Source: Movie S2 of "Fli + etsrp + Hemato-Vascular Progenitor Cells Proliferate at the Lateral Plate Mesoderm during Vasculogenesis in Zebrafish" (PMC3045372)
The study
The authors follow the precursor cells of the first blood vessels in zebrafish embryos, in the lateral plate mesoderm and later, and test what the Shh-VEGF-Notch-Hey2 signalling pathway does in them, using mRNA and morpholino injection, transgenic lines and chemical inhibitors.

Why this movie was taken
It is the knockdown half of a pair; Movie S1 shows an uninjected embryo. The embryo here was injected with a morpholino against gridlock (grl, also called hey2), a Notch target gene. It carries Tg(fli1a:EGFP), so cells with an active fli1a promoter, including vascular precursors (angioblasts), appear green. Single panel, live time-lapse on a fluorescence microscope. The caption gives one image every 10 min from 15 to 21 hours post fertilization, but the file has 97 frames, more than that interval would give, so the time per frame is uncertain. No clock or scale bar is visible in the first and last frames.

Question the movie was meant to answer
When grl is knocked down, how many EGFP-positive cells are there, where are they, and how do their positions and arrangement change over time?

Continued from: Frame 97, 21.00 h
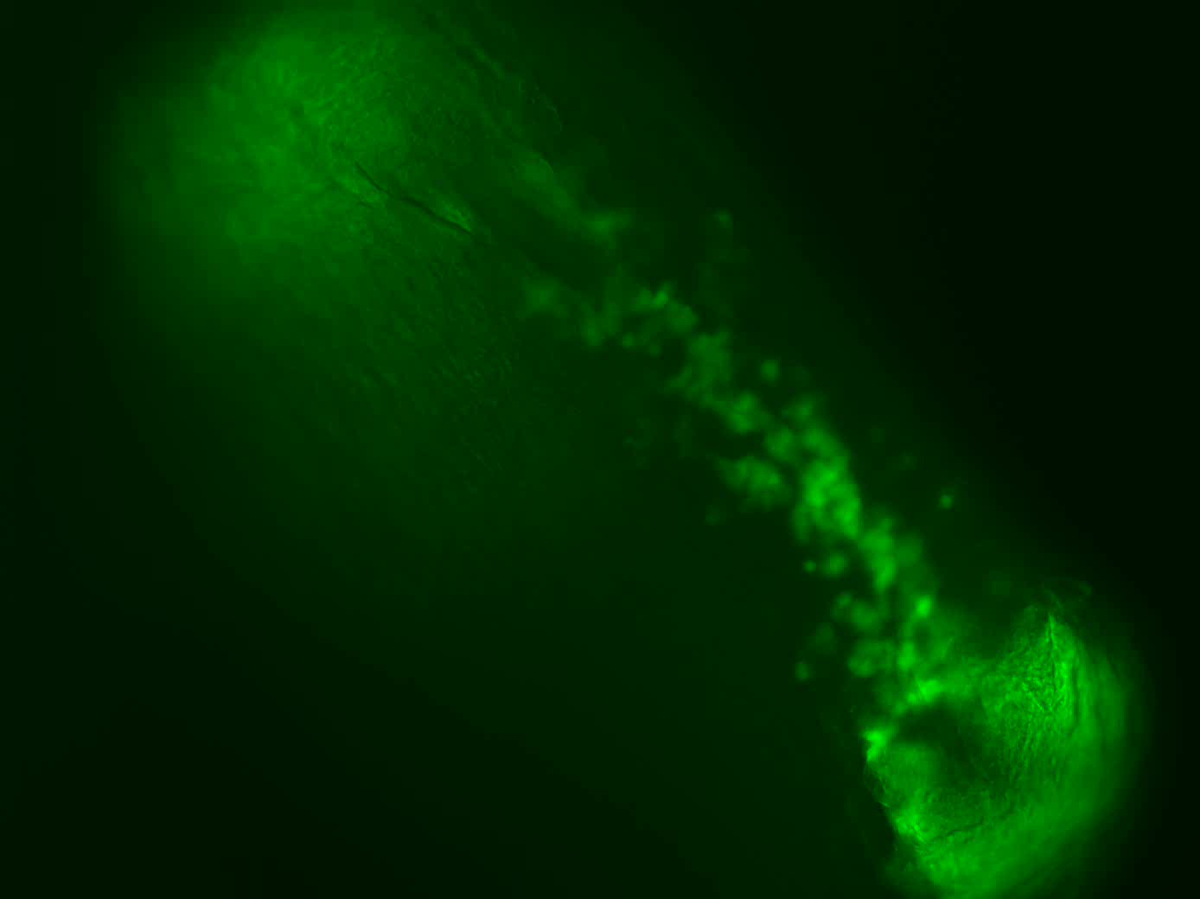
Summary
Angioblasts arise in the lateral plate mesoderm on both sides and move medially to build the first axial vessels. From other work, Shh, VEGF and Notch act in arterial fate, while midline migration persists without Shh or VEGF and follows mainly Elabela (PMC4468421); zebrafish Hey2 can also act upstream of Notch (PMC8833884). In this grl-morpholino embryo, EGFP-positive cells began as two separate rows (15.00 h). Both rows first edged together with the converging mesoderm, closing about 15% of the space between them by 15.38 h; then cells polarised and advanced individually (15.38-15.56 h), and near the weak end the space fell by almost half by 15.88 h while the tailward cords closed far more slowly. Between 15.88 and 16.31 h, cells from both sides formed a loose network with a multicellular bridge. A second contact formed through thin strands, one of which broke, and was filled by 17.62 h. Thereafter cells mainly remodelled contacts, and from about 18-19 h the ragged cord held its position, with several clusters beside it. No lumen was resolved. Times come from frame number. At 10 min per frame this movie would span about 16 h and its 72-frame control about 12 h, so rates and stages are provisional.

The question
Partly answered. Positions and arrangement are clear: two narrow lateral rows (15.00 h), polarised cells leaving them (15.38 h), a joined network (16.31 h), then an irregular axial cord with cells outside it (19.12 and 21.00 h). Grl-depleted angioblasts can therefore migrate and meet, assuming the knockdown worked. Number is poorly answered: the early frames show about two to four dozen resolvable cells or clumps across both rows, depending on the threshold, but later crowding, defocus and tissue fluorescence prevent counting. More bright area need not mean more cells. In Movie S1 the uninjected embryo is already joined by a network at its first frame, then fills in to broad, nearly continuous cords around a loop that shrinks almost shut. The knockdown embryo looks sparser and more ragged by comparison. It may also be late, but the two movies do not share a starting stage, view, exposure or frame count, and each shows one embryo, so the size of any delay or loss cannot be read from them.

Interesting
1. The two sides join first partway along the axis and then tailward, matching the head-to-tail wave known in normal embryos (PMC8863375). At the weakly expressing, probably headward end, two faint streaks still diverge at 21.00 h, although a thin chain of cells crosses between them at times (from about 16.7 h). This fork may be where the aorta is to stay paired rather than a failure to close. I am fairly sure of the order, less of the fork, because cells there are faint. Deep confocal imaging with somite landmarks in both embryos would test it.

2. Thin strands precede cell bodies at the second junction, and one strand breaks before lasting contact (16.50-17.62 h). Protrusions may probe for partners across the midline; the uninjected embryo also shows fine processes spanning the gap, so this behaviour does not look grl-specific. I am moderately sure; blur hides which cell made them. Membrane and nuclear reporters, with mosaic labelling, would show this.

3. Rearrangement nearly stops while clusters still lie outside the cord (19.12-21.00 h), whereas cells in the uninjected embryo keep shifting about twice as far between frames until near its end. The excluded cells could be vein precursors, other fli1a-positive cells or angioblasts stalled by grl loss, and the halt could also reflect an embryo slowed by the injection or imaging. Their persistence is clear, the cause a guess. Photoconversion, later arterial and venous markers, a control-morpholino embryo filmed alike and grl mRNA rescue would separate these.

4. Small round bodies leave the outer face of one row, two at about 15.75 h and another that detaches by 16.6 h, and they never rejoin. They may be extruded or dying cells. I am sure they detach, not what they are; a cell-death reporter in both embryos would tell, and would show whether grl loss costs angioblasts this way.

